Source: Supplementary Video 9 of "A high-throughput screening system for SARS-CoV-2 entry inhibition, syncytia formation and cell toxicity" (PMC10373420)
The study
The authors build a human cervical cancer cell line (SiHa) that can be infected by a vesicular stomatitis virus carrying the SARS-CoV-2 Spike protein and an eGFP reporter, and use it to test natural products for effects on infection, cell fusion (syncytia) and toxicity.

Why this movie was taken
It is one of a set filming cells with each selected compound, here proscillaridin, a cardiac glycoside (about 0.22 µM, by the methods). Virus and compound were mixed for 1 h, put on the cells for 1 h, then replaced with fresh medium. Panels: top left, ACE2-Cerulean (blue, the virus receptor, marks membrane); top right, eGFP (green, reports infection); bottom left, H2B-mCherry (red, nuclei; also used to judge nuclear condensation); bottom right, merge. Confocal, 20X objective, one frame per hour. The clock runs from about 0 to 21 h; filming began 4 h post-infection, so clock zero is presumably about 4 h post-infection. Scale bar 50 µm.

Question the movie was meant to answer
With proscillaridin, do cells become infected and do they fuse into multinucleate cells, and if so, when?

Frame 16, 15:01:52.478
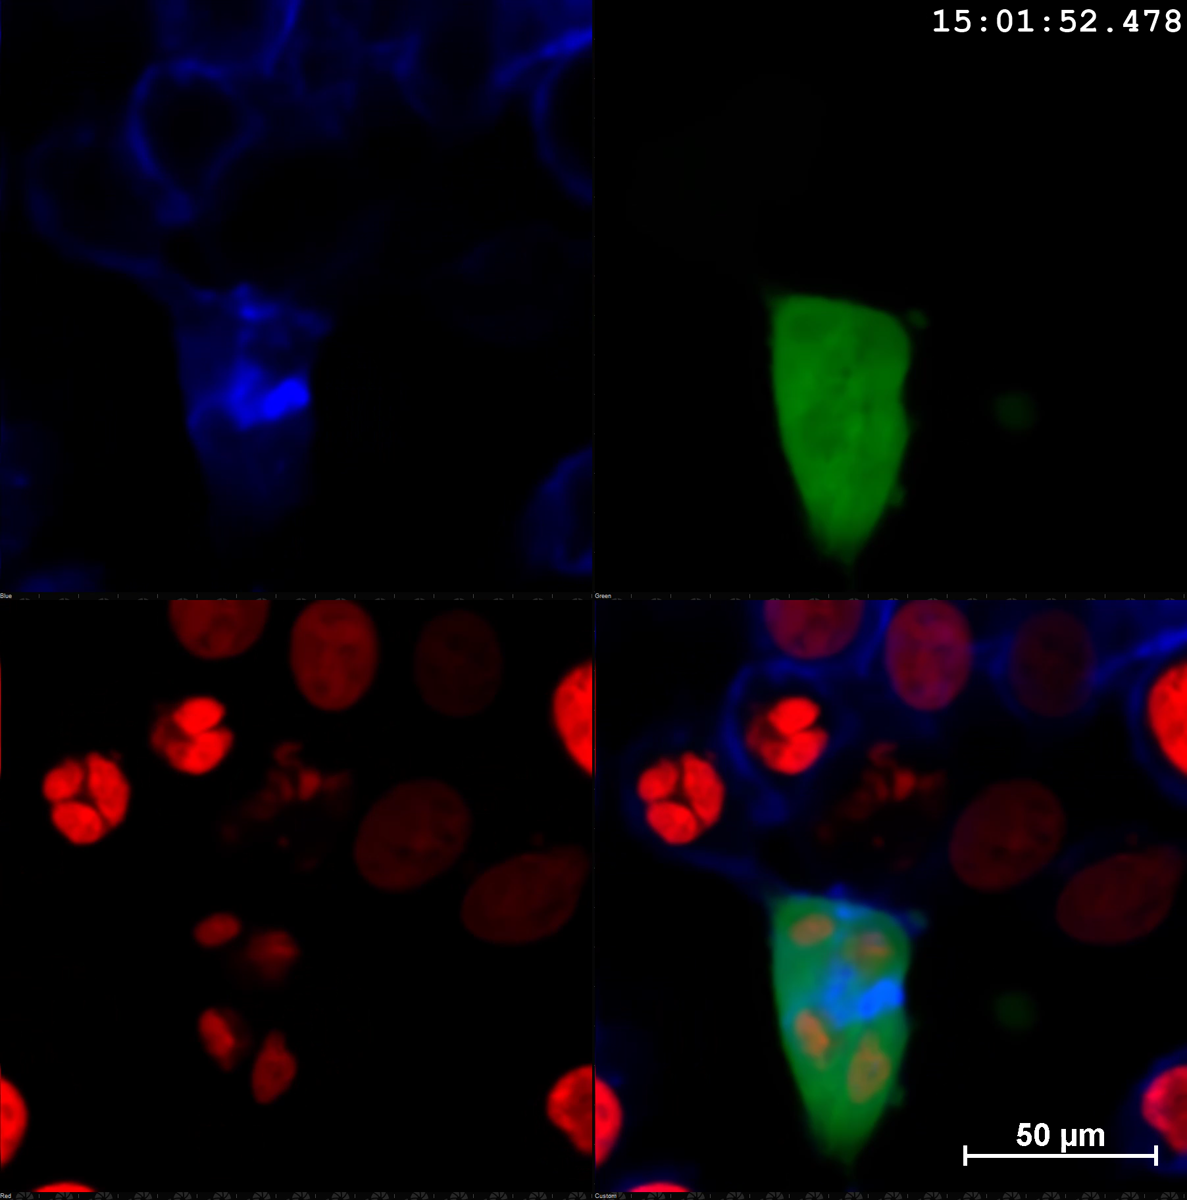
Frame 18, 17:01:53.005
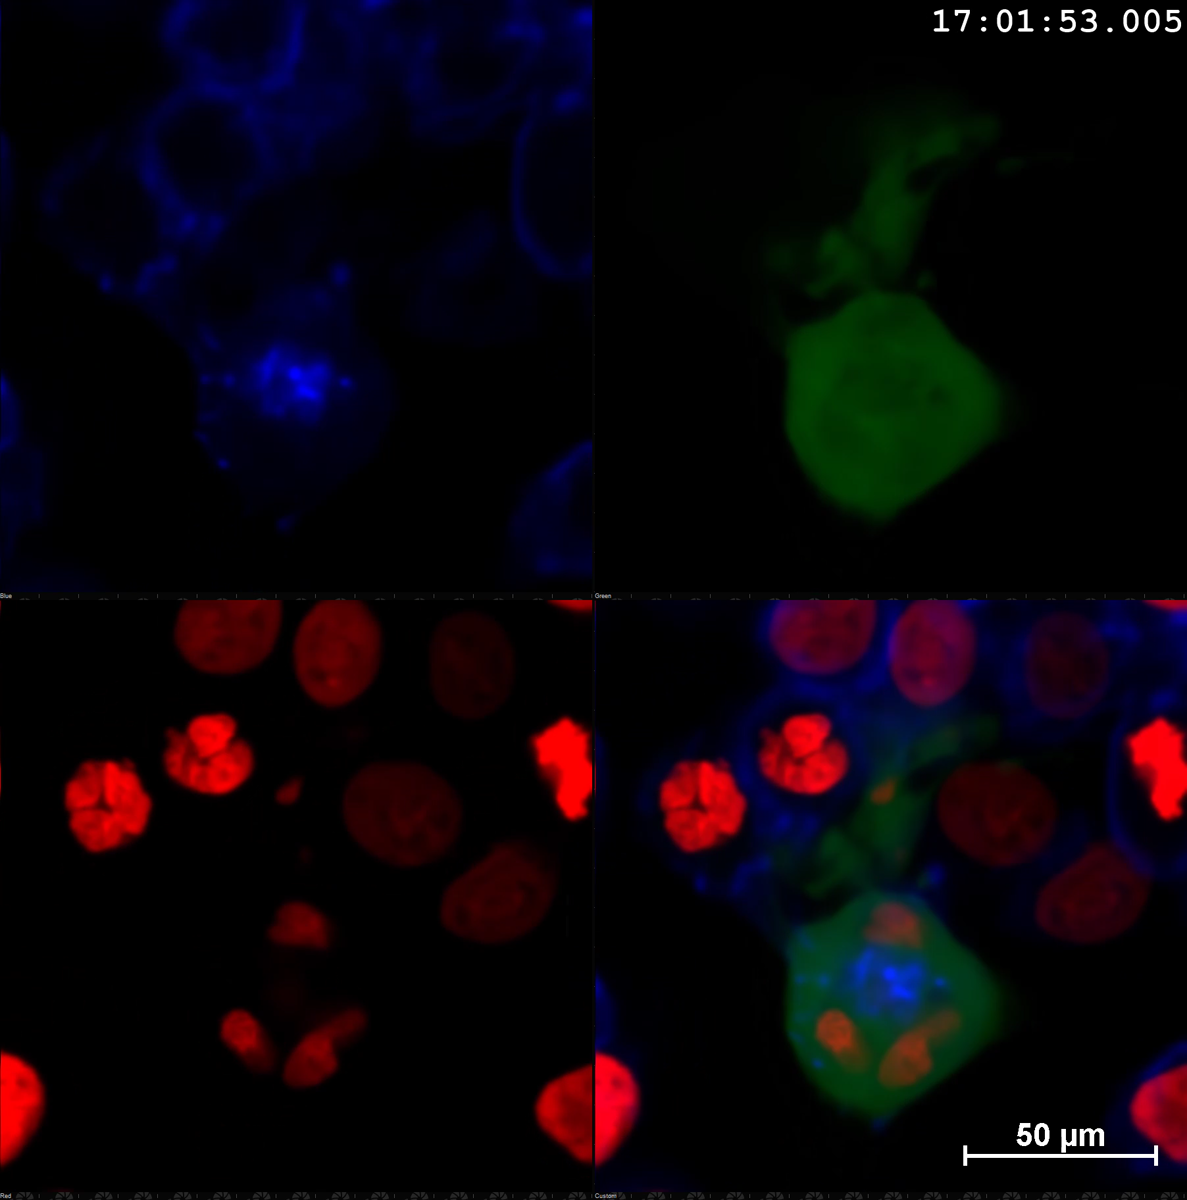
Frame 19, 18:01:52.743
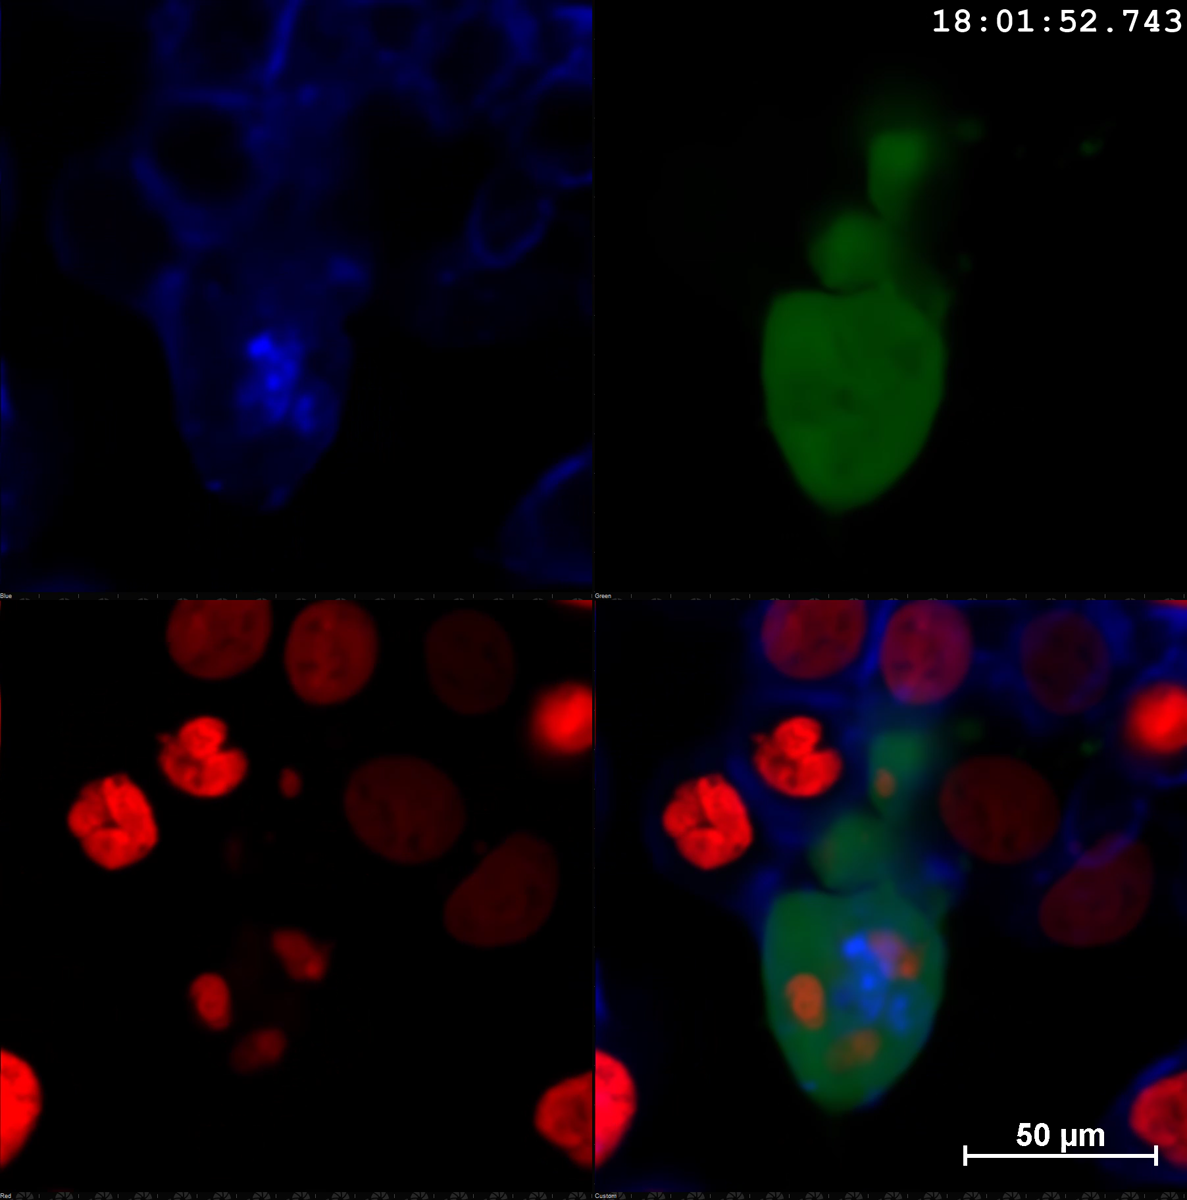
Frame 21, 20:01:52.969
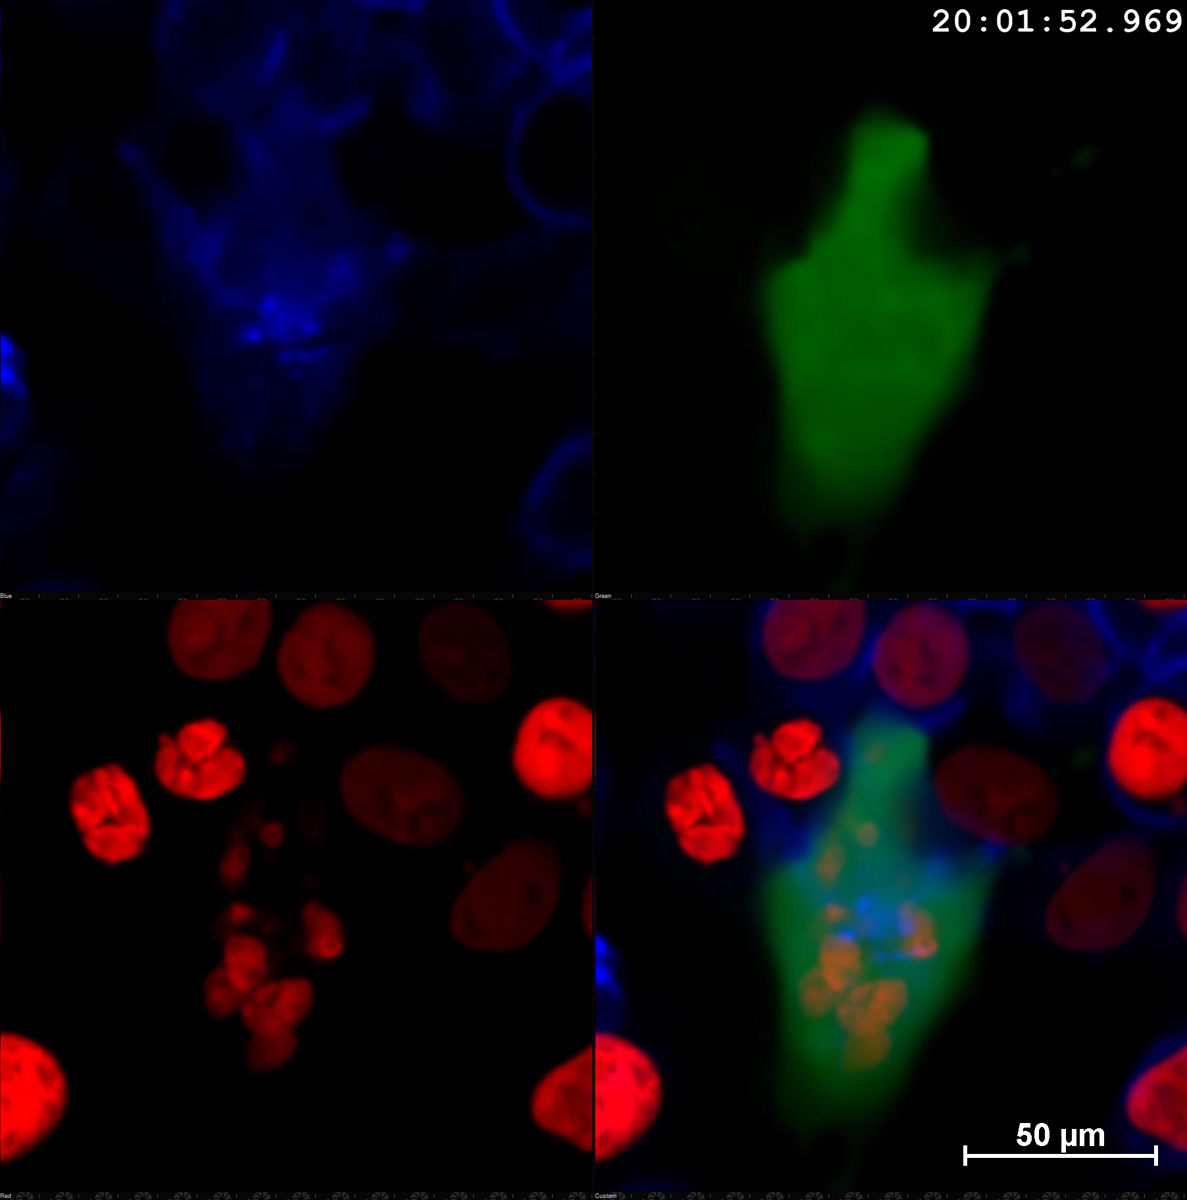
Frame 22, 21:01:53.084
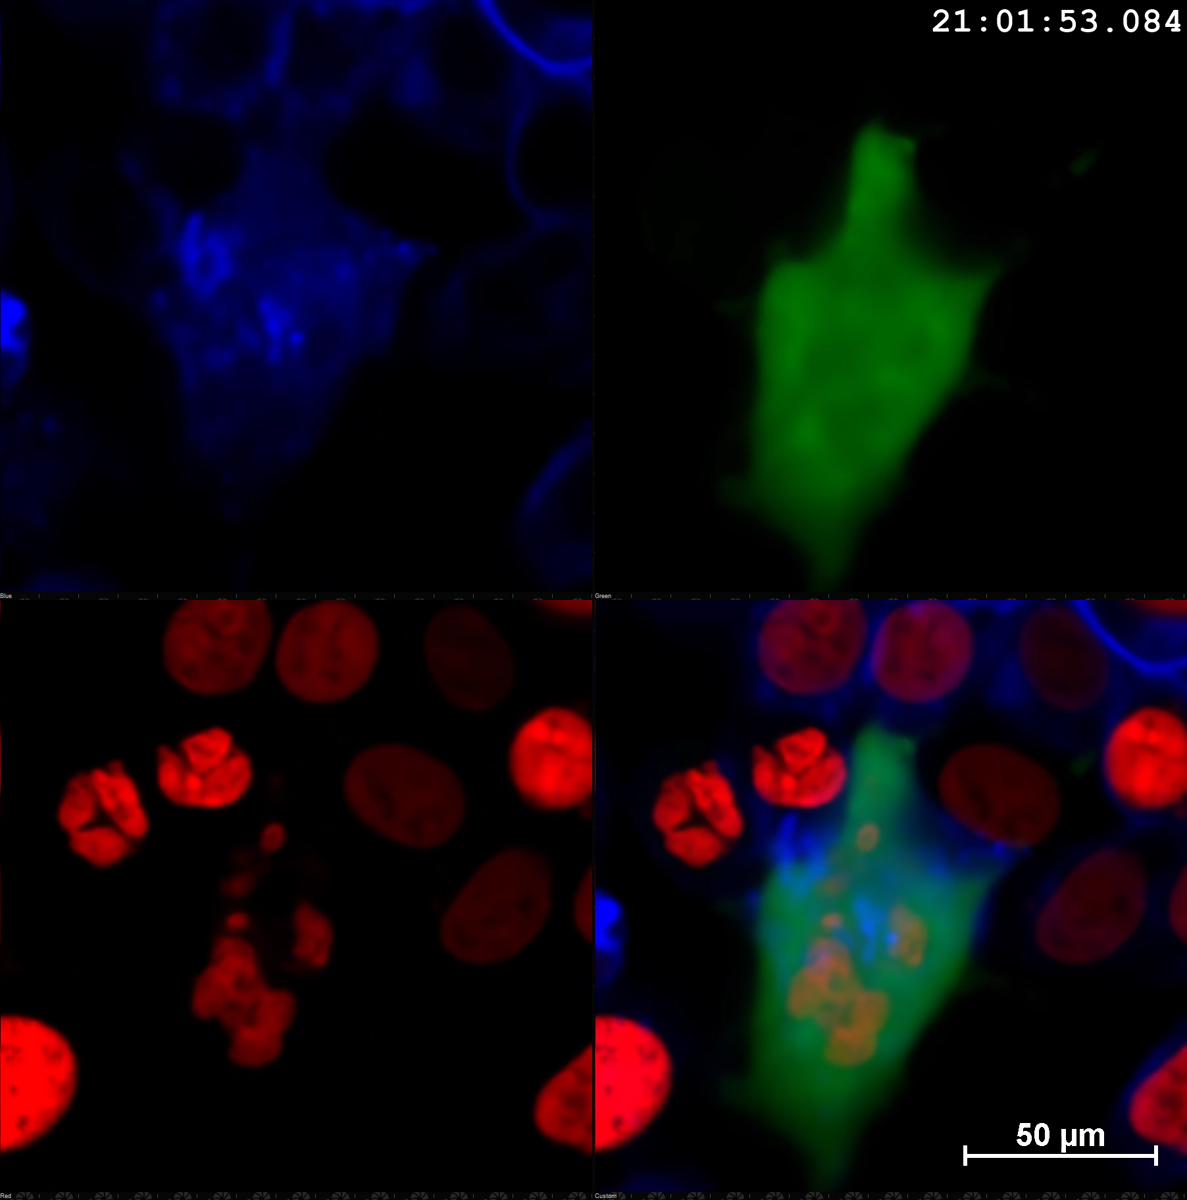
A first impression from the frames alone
The probable fusion partner is the neighbour with the least visible ACE2, while ACE2-rich cells in contact stay separate. From frame 16 the infected cell borders both a stalled mitotic cell with ACE2 at or near the detection limit and the clearly ACE2-rimmed upper-left daughters. In frames 18-22 eGFP occupies the territory of the ACE2-poor cell, whereas the ACE2-rich daughters keep their own outlines and have at most a trace of eGFP, even though ACE2 gathers at their contact by frame 22. If Spike-ACE2 density set who fuses, the opposite would be expected. The stalled mitotic state, a weak cortex, death of that cell, or ACE2 below detection could matter more than bright ACE2. It is also possible that this was not fusion: the infected cell may have spread over or engulfed a dying neighbour.

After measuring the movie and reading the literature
Infected cell probably fuses with receptor-poor dividing neighbour
In one event, an infected cell probably merged with a dividing neighbour carrying little but detectable virus receptor, while two receptor-richer cells nearby stayed separate; contact was unequal and receptor-rich cells did fuse in other movies, so this does not show that receptor amount is irrelevant.

The tests that would settle this, a second cytoplasmic dye, ACE2 blocking, fusion-dead Spike and z-stacks, cannot be run on the movie. What follows rests on one event.

A cell carrying viral Spike can fuse with a neighbour that displays ACE2. The first reader saw that the cell joined here was the one with least visible ACE2, while ACE2-rich daughters stayed apart.

Fusion is the likeliest account. Between frames 17 and 18 the infected cell's eGFP fell from 99 to 53 and its ACE2 signal from 53 to 28, while green area in the mitotic neighbour's territory rose from 921 to 20,492 pixels. Inside the infected cell's own nuclei eGFP halved (99 to 52) but H2B did not change (77 to 79), which argues against focus alone. The neighbour's separate chromatin vanished, and chromatin in the infected body later roughly doubled; that it came from the neighbour is inference. Several measurements go the other way: in-plane eGFP fell 13%, the new territory reached only 24 against 53 in the body at frame 18, the body widened 18%, and body chromatin dipped at frame 19. The green was ragged. Engulfment of a dying cell stays possible. A fusion in Video 6 shows a similar fall in median eGFP, 100 to 60, but its measured area includes a second cell and its total eGFP rose, so it is not a clean control.

The partner was ACE2-poor, not ACE2-negative: rim 9-19 grey levels, against 33-83 for the two daughters and under 1 for background. The daughters stayed at 2-3 grey levels of eGFP at frame 22, against 48 in the partner's zone.

The inference about receptor density is weaker. Before fusion the infected cell's upper edge faced the mitotic cell; one daughter touched only at a corner. A second ACE2-poor neighbour bordered the syncytium for about four hours without filling, so 1 of 2 poor and 0 of 2 rich neighbours joined. Of five other movies opened, two were scored. In the control, cells with rims about 21 joined first, one with rim 66 an hour later, and the brightest never. In Video 6 an ACE2-bright metaphase cell joined. Low ACE2 is no rule.

The modest reading is that low ACE2 can be enough and that contact extent may have chosen the partner; the cause is untested. The paper text read and Figs. 3 and 10 report syncytia and their start times, not partner choice; Supplementary Fig. 7 was not opened. Spike fusion with ACE2-negative cells is already published (PMC10384293). What remains is one filmed case among competing neighbours.

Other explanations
(a) Spreading over or engulfing a dying neighbour: fits stalled mitosis, ragged green and chromatin fragments at frame 18; does not readily explain eGFP halving inside the donor nuclei at constant H2B. About 0.15.
(b) Focus, flattening or leakage at frame 18: body area grew 18% and eGFP fell 13% in plane, but H2B in the same nuclei did not fall. About 0.07 as sole cause.
(c) Mitotic state favours fusion: this partner and a Video 6 metaphase cell are mitotic; but the upper Video 6 metaphase cell lay against the donor from about frame 10 and was at G=0 through frame 13, and interphase cells join in Video 4. About 0.2 as a contributor; untested.
(d) High ACE2 protects neighbours: the brightest Video 4 cell stays dark then disappears from the field as an intact cell at frame 17, and 0 of 2 daughters here fuse; but the rim-66 Video 4 and rim-53.5 Video 6 cells fuse. The daughters have condensed, cleft nuclei and may be abnormal. About 0.07.
(e) ACE2-independent spike fusion: reported in ACE2-negative cells (PMC10384293), unnecessary here because ACE2 is detectable. About 0.1. (c)-(e) concern the cause of choice and are not exclusive.

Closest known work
Nearest: PMC10384293 (opened in passages): spike fuses ACE2-negative HEK293T, and it cites spread from ACE2-positive to ACE2-negative cells. Same: high partner ACE2 is not required. Different: bulk split-protein assay, no competing neighbours, no mitosis; here the partner has some ACE2. What is left as new is only one filmed case in which an ACE2-poor mitotic cell joins before ACE2-rich neighbours.
PMC10507024 (opened in passages): ACE2 clusters at spike contacts precede dye transfer. Same: ACE2 gathers at contacts. Different: here it gathered beside daughters that had not fused by the end.
PMC8104966 (opened in passages): synapse-like contacts; fusion with endogenous-ACE2 VeroE6 as well as high-ACE2 U2OS. Different: no partner competition.
PMC12031222 (abstract only): receptor density and HIV fusion dynamics.
PMC8530504 (abstract only): micronuclei in spike syncytia.

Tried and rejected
Focus change as sole cause (unlikely: H2B in the same nuclei constant). Undetectable ACE2 in the partner (rejected: rim 9-19 over background <1). eGFP in the lower-left daughter as transfer from fusion (unsupported: about 1 grey level at frame 11 before contact). A rule that ACE2-rich cells resist fusion (rejected by the rim-53.5 Video 6 cell and rim-66 Video 4 cell). Using Video 6 as a clean dilution control (withdrawn: the frame-14 component includes a second cell and total eGFP rose). Perimeter-to-nucleus distance as a contact measure is only a rough proxy, and after fusion cannot separate contact from overlap.

